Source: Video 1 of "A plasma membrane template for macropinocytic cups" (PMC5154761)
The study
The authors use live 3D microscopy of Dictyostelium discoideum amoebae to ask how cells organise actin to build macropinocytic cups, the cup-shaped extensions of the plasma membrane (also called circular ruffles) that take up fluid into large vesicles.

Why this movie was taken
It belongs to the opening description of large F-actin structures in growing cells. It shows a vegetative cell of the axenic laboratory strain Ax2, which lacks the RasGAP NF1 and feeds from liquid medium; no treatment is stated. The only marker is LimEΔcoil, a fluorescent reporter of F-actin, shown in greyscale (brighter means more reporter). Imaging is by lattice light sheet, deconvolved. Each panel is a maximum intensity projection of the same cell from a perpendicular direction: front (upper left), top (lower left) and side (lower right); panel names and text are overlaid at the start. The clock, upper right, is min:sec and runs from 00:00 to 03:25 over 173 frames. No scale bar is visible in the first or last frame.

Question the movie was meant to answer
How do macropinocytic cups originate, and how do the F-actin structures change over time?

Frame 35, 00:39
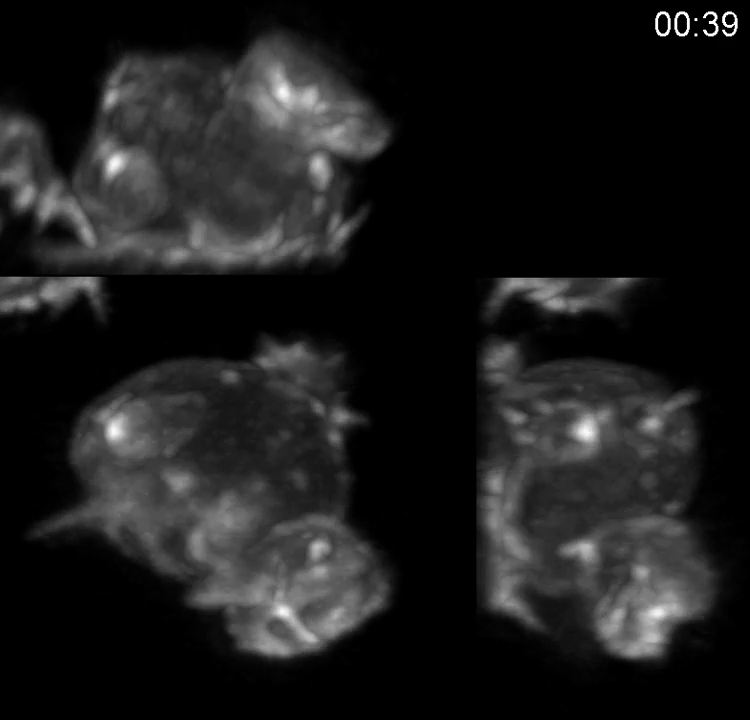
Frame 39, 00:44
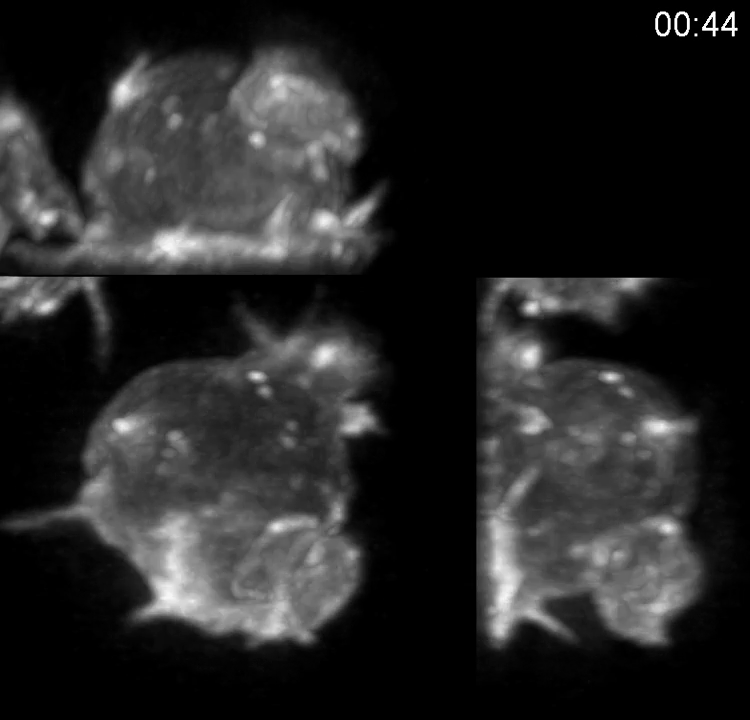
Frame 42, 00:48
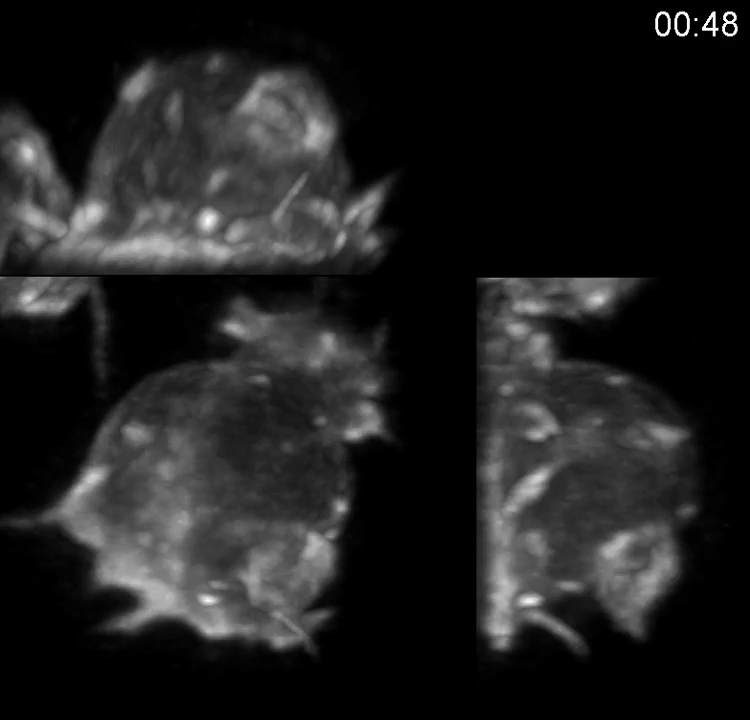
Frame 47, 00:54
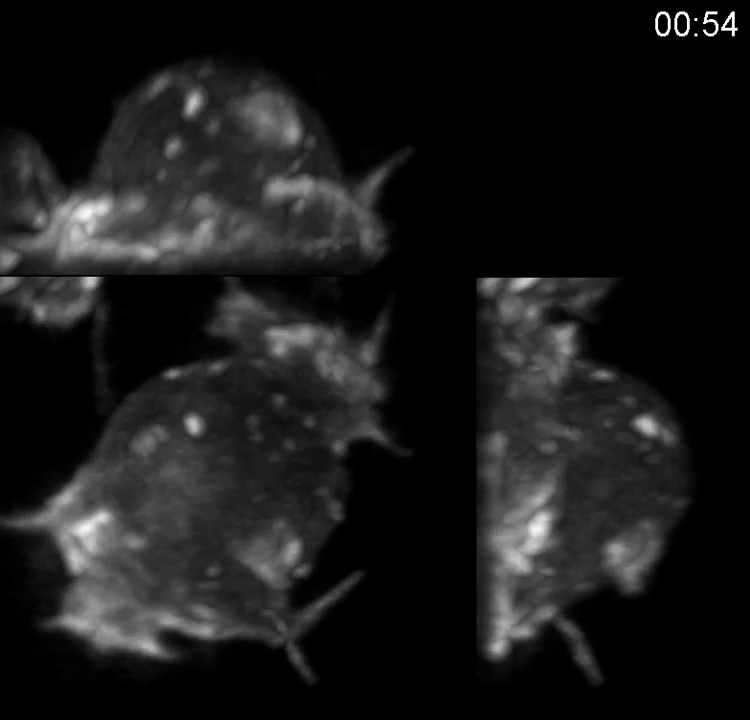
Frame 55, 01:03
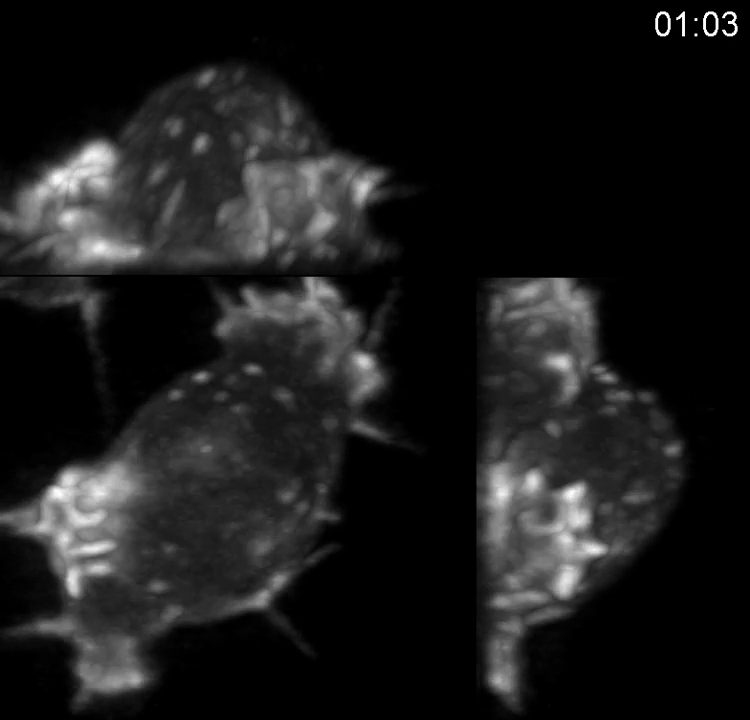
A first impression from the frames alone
The cell appears to alternate between a cup-building state and a substrate-spreading state. Frames: cups dominate at the start. A basal F-actin sheet spreads from about 00:32 as they are lost. New cups dominate from about 01:03 to 02:13. A second basal sheet spreads from about 02:18 as those cups lose F-actin, then fades from about 02:46 as new cups grow. The two sheet onsets are about 106 s apart. Knowledge: Ras/PIP3/actin patches in Dictyostelium are excitable, and basal waves and cups share components. Inference: the cups may not be independent. A cell-wide variable, such as membrane tension, refractoriness or a limited pool of Ras, PIP3 or Arp2/3, may end several cups within seconds and send the next patch to the substrate. Only two turnovers are seen, so this is a lead and not a rhythm.

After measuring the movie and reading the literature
Drinking cups fade as a base sheet appears
In one amoeba the actin in its fluid-gulping cups faded while actin spread along its underside, fully once and partly a second time, but none of six other cells looked at showed the whole cycle.

The tests this claim needs come first. A cell-wide switch needs many cells in unscaled 3D, a PIP3 reporter and shuffled cup histories; none can be run on these projected movies. The tests that could be run went against it: 0 of 6 other cells show the full cycle, and 12% of circular shifts give as strong a negative correlation.

What is seen is narrower. A growing Dictyostelium cell drinks through actin-lined cups. In one cell, cups faded around the time actin rose at the base, in 2 of 2 turnovers. In the first, three cup regions reached half-loss at 31-33 s and the basal line half-rose at 36 s. The sheet covered most of the footprint, and ruffles then grew from its edges. In the second, two cup regions fell at 131 and 136 s and the base rose at 141 s, but the sheet was one-sided, beside a neighbour and the field edge.

The apparent order, cups first, is weak. The interior I divided by brightens about 4-fold in the first turnover, which shifts cup loss earlier and sheet rise later. With another normaliser the times overlap. Basal dots are already present at cup half-loss. In Videos 7 and 3, basal actin grows while cups are still bright.

Other cells show pieces. Video 7 goes from cups to a sheet. A neighbour in Video 13, the wider field around this cell, goes from a sheet to cups. Video 3, Video 5 and a second neighbour restart ruffles without a clear sheet. Video 6 shows no sheet in the frames viewed. The neighbours change at different times, which argues against a stage artefact.

The source paper already reports that basal waves come from ruffles and suppress other large actin structures; its figure from this cell shows neither turnover. A later paper calls basal waves frustrated macropinosomes that make macropinosomes only if they escape up the side, which fits the recovery seen here. The best reading is a basal wave that escapes into ruffles. Chance timing, and contact with substrate or neighbour, remain open. Tension, refractoriness and limited pools were not measured. What is left as new is small: the sequence cups, sheet, ruffles in one cell, with a partial second turnover.

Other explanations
(These address different parts and do not sum to 1.)
(1) Coincidence of ordinary cup closure with an independent basal event, 0.4: two turnovers only, circular-shift fraction 0.12. Against: three cup regions half-decay within 2 s in turnover 1 and two within 5 s in turnover 2, though a shared denominator makes these look more alike.
(2) Contact or spreading on substrate or neighbour triggers basal actin, 0.3. For: early basal actin is sparse; a neighbour lies beside the second sheet. Against: cell signal is already in the basal slab in frames 20-30, width 234-295 px, 318 px at frame 36.
(3) Display scaling or bleaching creates the sheet, 0.05: the sheet survives ratios within a frame. Scaling does affect the timing, as stated.
(4) Z-drive movement brings the base into view, 0.07: Video 13, which shows this field, admits jitter. Against: the lower edge of signal keeps its row, and neighbours change at different times.

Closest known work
Nearest: PMC5154761 (opened). Same strain and reporter; a basal wave suppresses other large structures. Differs: no return to cups is described for that cell. PMC7614961 (opened by keyword): basal waves are 'frustrated macropinosomes', making macropinosomes only if they escape up the side, which matches the recovery here; no cup-sheet timing in the passages read. PMC2851664 (opened by keyword): basal waves resemble planar phagocytic cups. PMC7616836 (opened by keyword): stalled-wave model, tension within a cup. PMC4289068 (abstract only): periodic dorsal ruffles in fibroblasts. LEFT AS NEW: only the sequence cups-sheet-ruffles within one cell, with a second partial turnover.

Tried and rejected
Cell-wide switch: not supported by count (0 of 6 other cells) or by circular shift (12%). Cup-before-sheet order: holds with interior normalisation, not clearly with p99 scaling. Lagged correlation: two smooth cycles make it uninformative. Video 13 per-cell intensities: cells merge and the view is oblique, not used. Positive control: in Video 7 the basal-line measure rises from 42 px (frame 49) to 309 px (frame 69), and bright upper pixels fall from 7387 to 834; z-jitter near frame 71 limits timing, and there the sheet starts while cups are bright, the opposite of the order proposed. Not possible here: unscaled 3D intensities, a PIP3 signal in this cell, many cells with shuffled cup histories.

